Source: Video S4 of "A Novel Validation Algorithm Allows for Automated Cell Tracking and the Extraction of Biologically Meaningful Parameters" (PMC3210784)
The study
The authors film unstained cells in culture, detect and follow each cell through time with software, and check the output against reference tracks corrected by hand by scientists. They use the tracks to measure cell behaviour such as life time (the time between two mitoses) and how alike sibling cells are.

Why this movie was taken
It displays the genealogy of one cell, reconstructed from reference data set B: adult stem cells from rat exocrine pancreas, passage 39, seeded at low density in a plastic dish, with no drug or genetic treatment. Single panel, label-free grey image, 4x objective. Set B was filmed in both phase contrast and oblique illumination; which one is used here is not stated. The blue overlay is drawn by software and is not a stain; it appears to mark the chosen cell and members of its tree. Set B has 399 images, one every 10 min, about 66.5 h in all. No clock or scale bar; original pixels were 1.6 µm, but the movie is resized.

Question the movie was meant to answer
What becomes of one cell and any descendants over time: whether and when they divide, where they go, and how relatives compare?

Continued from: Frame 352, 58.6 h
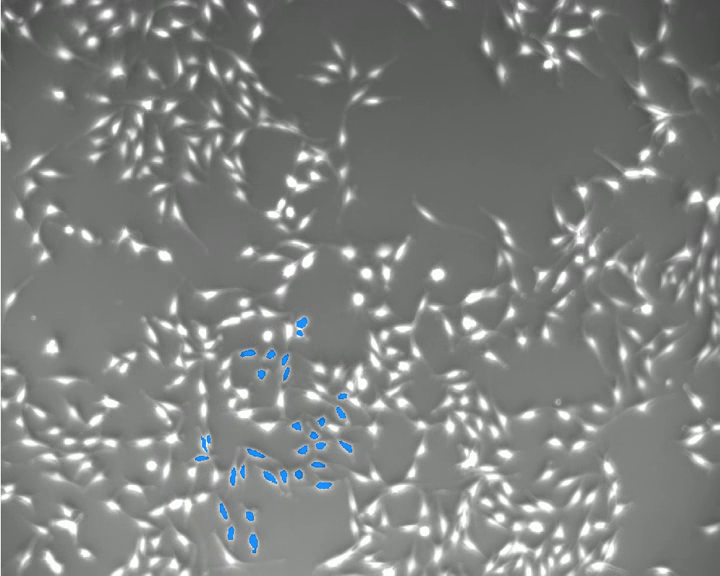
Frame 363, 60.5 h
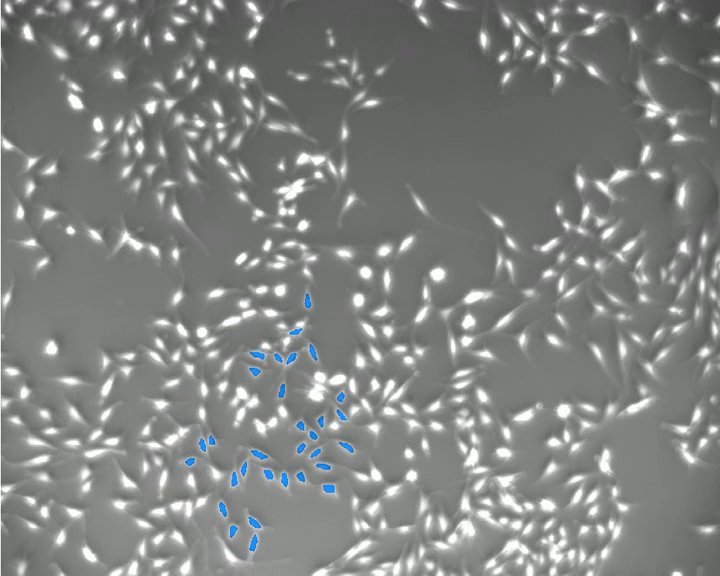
The founder's line is now one cell short of finishing its fifth round, with 31 marked cells. The topmost cell, which had drawn in its taper, had split by 59.0 h after about 12 h, confirming that it was entering mitosis. Its daughters crawled apart in opposite directions. Only one cell, in the far-left trio, has still to divide. At about 14.4 h old it has outlived all its divided relatives of this generation (9.1-12 h), including its own sister, which lived about 10.8 h, so a slower cycle or a pause is likely, although phase cannot be read.

The other newborns are respreading into spindles with little travel. The small one touching an unmarked round cell stayed compact until about 59.8 h, then lengthened.

In a small isolated unmarked group at the edge of the open plastic, several cells rounded between 59.0 and 59.5 h and split by about 60.2 h; such synchrony fits shared ancestry or a local cue. Three disc-shaped unmarked cells above the line have not cleaved. In phase contrast two are dark with broad flat margins, so they are spread interphase cells; the third is bright and rounder but dimming, as if flattening without having divided.

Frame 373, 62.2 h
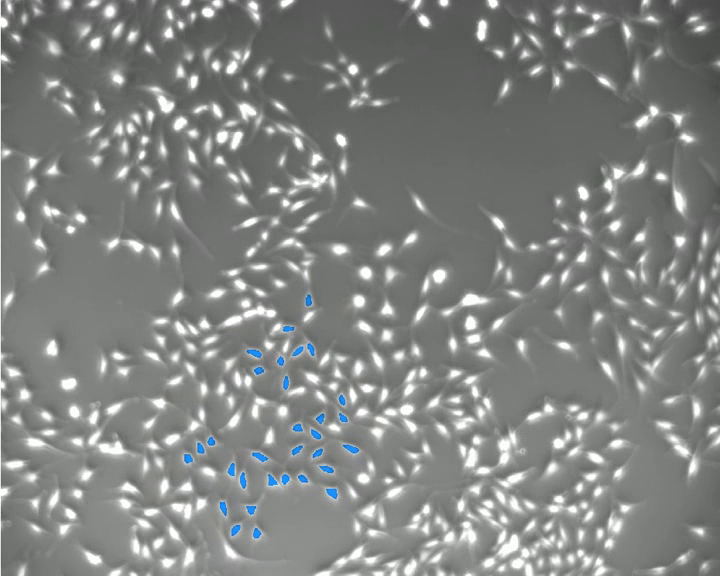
The founder's 31 marked cells are between divisions. None splits by 62.2 h, and most shift by less than a body length while alternating between compact and tapered shapes. The newborns are only about 3-7.5 h old, so their quiet probably reflects growth and DNA replication rather than slowing. The undivided cell in the far-left trio is the exception. At about 16 h it has outlived its relatives further, strengthening the case for a slow cycle or pause. It drew in to a compact shape at about 61.0-61.7 h without splitting, and in phase contrast it stayed dark rather than bright, so this was ordinary contraction, not mitotic rounding.

Unmarked cells bordering the marked groups completed a burst: a clump of rounded cells became smaller, crowded daughters around 60.8-61.0 h, then spread into spindles by about 61.7 h. In the isolated open-plastic group, one cell rounded at 61.3 h and appeared as a touching pair, or beside a second rounded neighbour, by 61.7 h; small daughters were there by 62.2 h, and the cell below had rounded, probably entering mitosis. The three disc-shaped cells above the line are all dark and flat-margined in phase contrast now, so the third has respread without cleaving.

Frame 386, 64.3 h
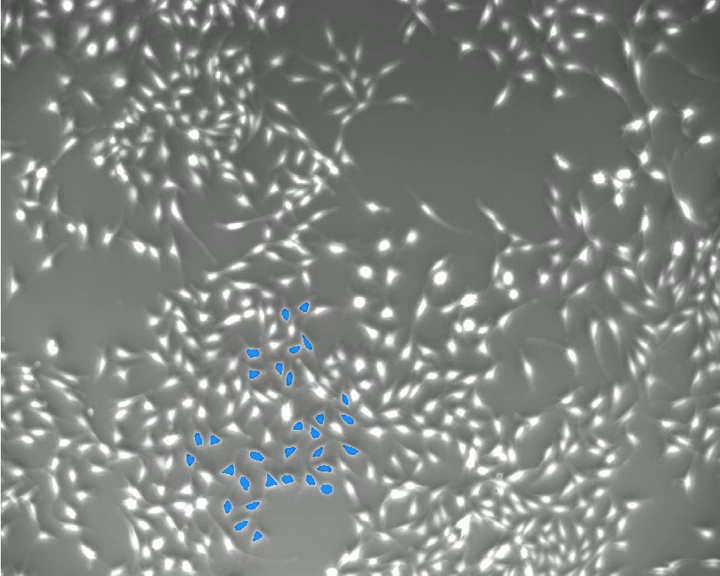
The founder's 31 marked cells remain between divisions: none has split by 64.3 h. The newborns are now about 5-9.5 h old, so the eldest have only just passed the shortest of their mothers' life times (9.1-12 h), and no further slowing can be claimed. One cell at the right end of the lower arc drew in its taper by about 64.0 h, possibly entering mitosis. The undivided far-left cell, now about 18 h old, still lags, further favouring a slow cycle or pause. Near the top, two marked cells crept close together, but most others barely travelled.

Unmarked cells kept dividing. In the isolated open-plastic group, the central round cell was gone by 62.8 h and the group spread as radiating spindles, consistent with the division I expected. The upper-left colony's large round cells gave way to crowded small bodies, probably newborns. In the right-hand colony, one of two adjacent compact cells became a knobbed cluster at 63.2 h, then two small bodies flanking its undivided neighbour, probably blebbing daughters. The three disc-shaped cells above the line still have not cleaved; being flat and attached, they are probably slow-cycling or quiescent.

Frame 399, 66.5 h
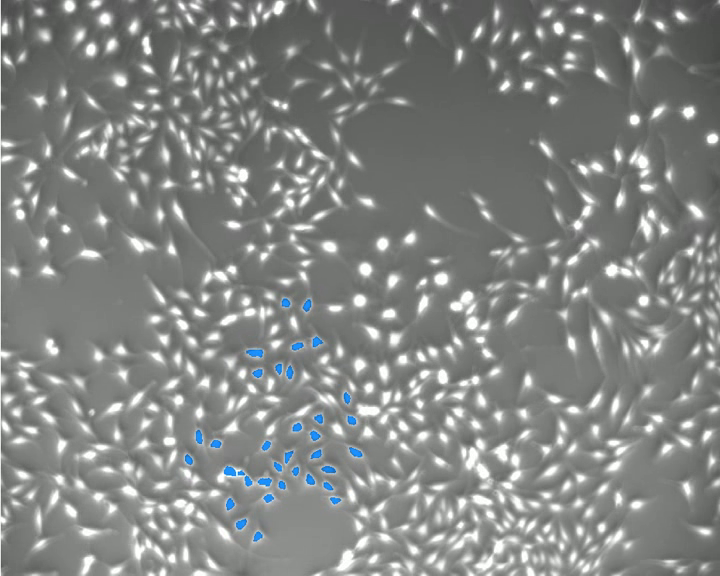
The founder's line has begun a sixth round of division as the recording ends. Four cells in and just above the lower arc split, giving 35 marked cells. The right-end cell that had drawn in its taper stretched by 65.0 h and was two by about 65.2 h, confirming mitotic entry; a neighbour and a cell just above followed at about 65.8 h. The fourth, round at 65.8 h, was a bent body at 66.3 h and is parting into two at 66.5 h, one part still small. These cells lived about 10.5-11 h, close to the previous generation. Traced back, all four come from the same granddaughter's branch that led the previous wave, and the first two are sisters. Early timing has thus persisted in one branch for two rounds, which supports inheritance, although a shared neighbourhood remains possible.

The far-left trio is still three, so its laggard is now about 20 h old.

Unmarked right-hand cells also rounded, cleaved and respread as fans and chains, some within about an hour. The three disc-shaped cells never divided; flat and attached in phase contrast, they are more likely quiescent or slow-cycling than arrested in mitosis.

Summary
These pancreatic stem cells multiply by repeating a cycle: spread and crawl on plastic, draw in and round up, cleave, then respread, probably through actin protrusion and renewed adhesion. Rounding to separation usually took about an hour or less; two unmarked cells needed 2-2.5 h. The founder, attached but weakly spread, divided at about 13.4 h. Its line divided again at about 27.5-28.6 h, 35.9-36.5 h, 45.4-47.1 h and 54.6-59.0 h, giving 2, 4, 8, 16 and then 31 marked cells, with one cell undivided. A sixth round began at about 65 h and brought the count to 35, with no marked death seen.

Between waves the cells alternated between compact and tapered shapes and mostly travelled little, so the family became a loose, mixed patch near its origin. Unmarked families divided in local bursts at other times. The sparse culture filled to crowded colonies by 66.5 h, while the marked line's life times crept up only modestly.

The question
The movie answers this well for division, place and timing. The founder yields 35 descendants through five nearly complete rounds and the start of a sixth (frames at 0.0, 38.4, 50.5, 58.6 and 66.5 h). They stay in one region; some relatives separate widely, others remain close, and cousins intermingle.

Following each cell from frame to frame gives the tree. Life times were 14 and 15 h in the founder's daughters, 7.6-9.0 h in the granddaughters, 9.4-10.6 h in the next generation and 9.1-12 h in the one after. In 14 of 15 sister pairs the two life times differed by 1.5 h or less. In the exception, one far-left cell divided after about 10.8 h and its sister was still undivided at about 20 h. In the largest generation, sisters differed by about 0.8 h and non-sisters by about 1.0 h on average, so the whole family is similar and sisters only slightly more so. Inherited timing cannot be separated from local cues. The founder's own life time is unknown because its birth was not filmed.

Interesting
1. The cycle shortened from 14-15 h to a mean of about 8.3 h, then lengthened to about 10.0 and 10.8 h. Recovery from seeding, with a shorter G1, could explain the first change and growing density the second. The trend is clear, but it comes from one family and its causes are guesses. Test: FUCCI imaging across many founders, seeding delays and densities.

2. Synchrony loosened, yet timing ran in branches: the last three complete or nearly complete waves spanned about 0.5, 1.7 and 4.4 h. The four cousins from one granddaughter opened the fifth round, and their daughters were the only cells to open the sixth. In other mammalian cells cycle length is correlated as far as second cousins (PMC7018508). I am fairly sure of the pattern, less so that it is inherited, since the branch also shares a place. The laggard may be quiescent or damaged. Test: replate separated cousins, with CDK2 and p21 reporters.

3. One unmarked cell began to cleave at 5.0-5.7 h, rejoined into one body by 6.0 h, and stayed single until it rounded at 20.6 h and took about 2 h to divide into two. Failed cytokinesis followed by a slow mitosis of a binucleate, tetraploid cell is likely; nuclei were not visible, so ploidy is a guess. Test: histone and tubulin labels to count nuclei and spindle poles.

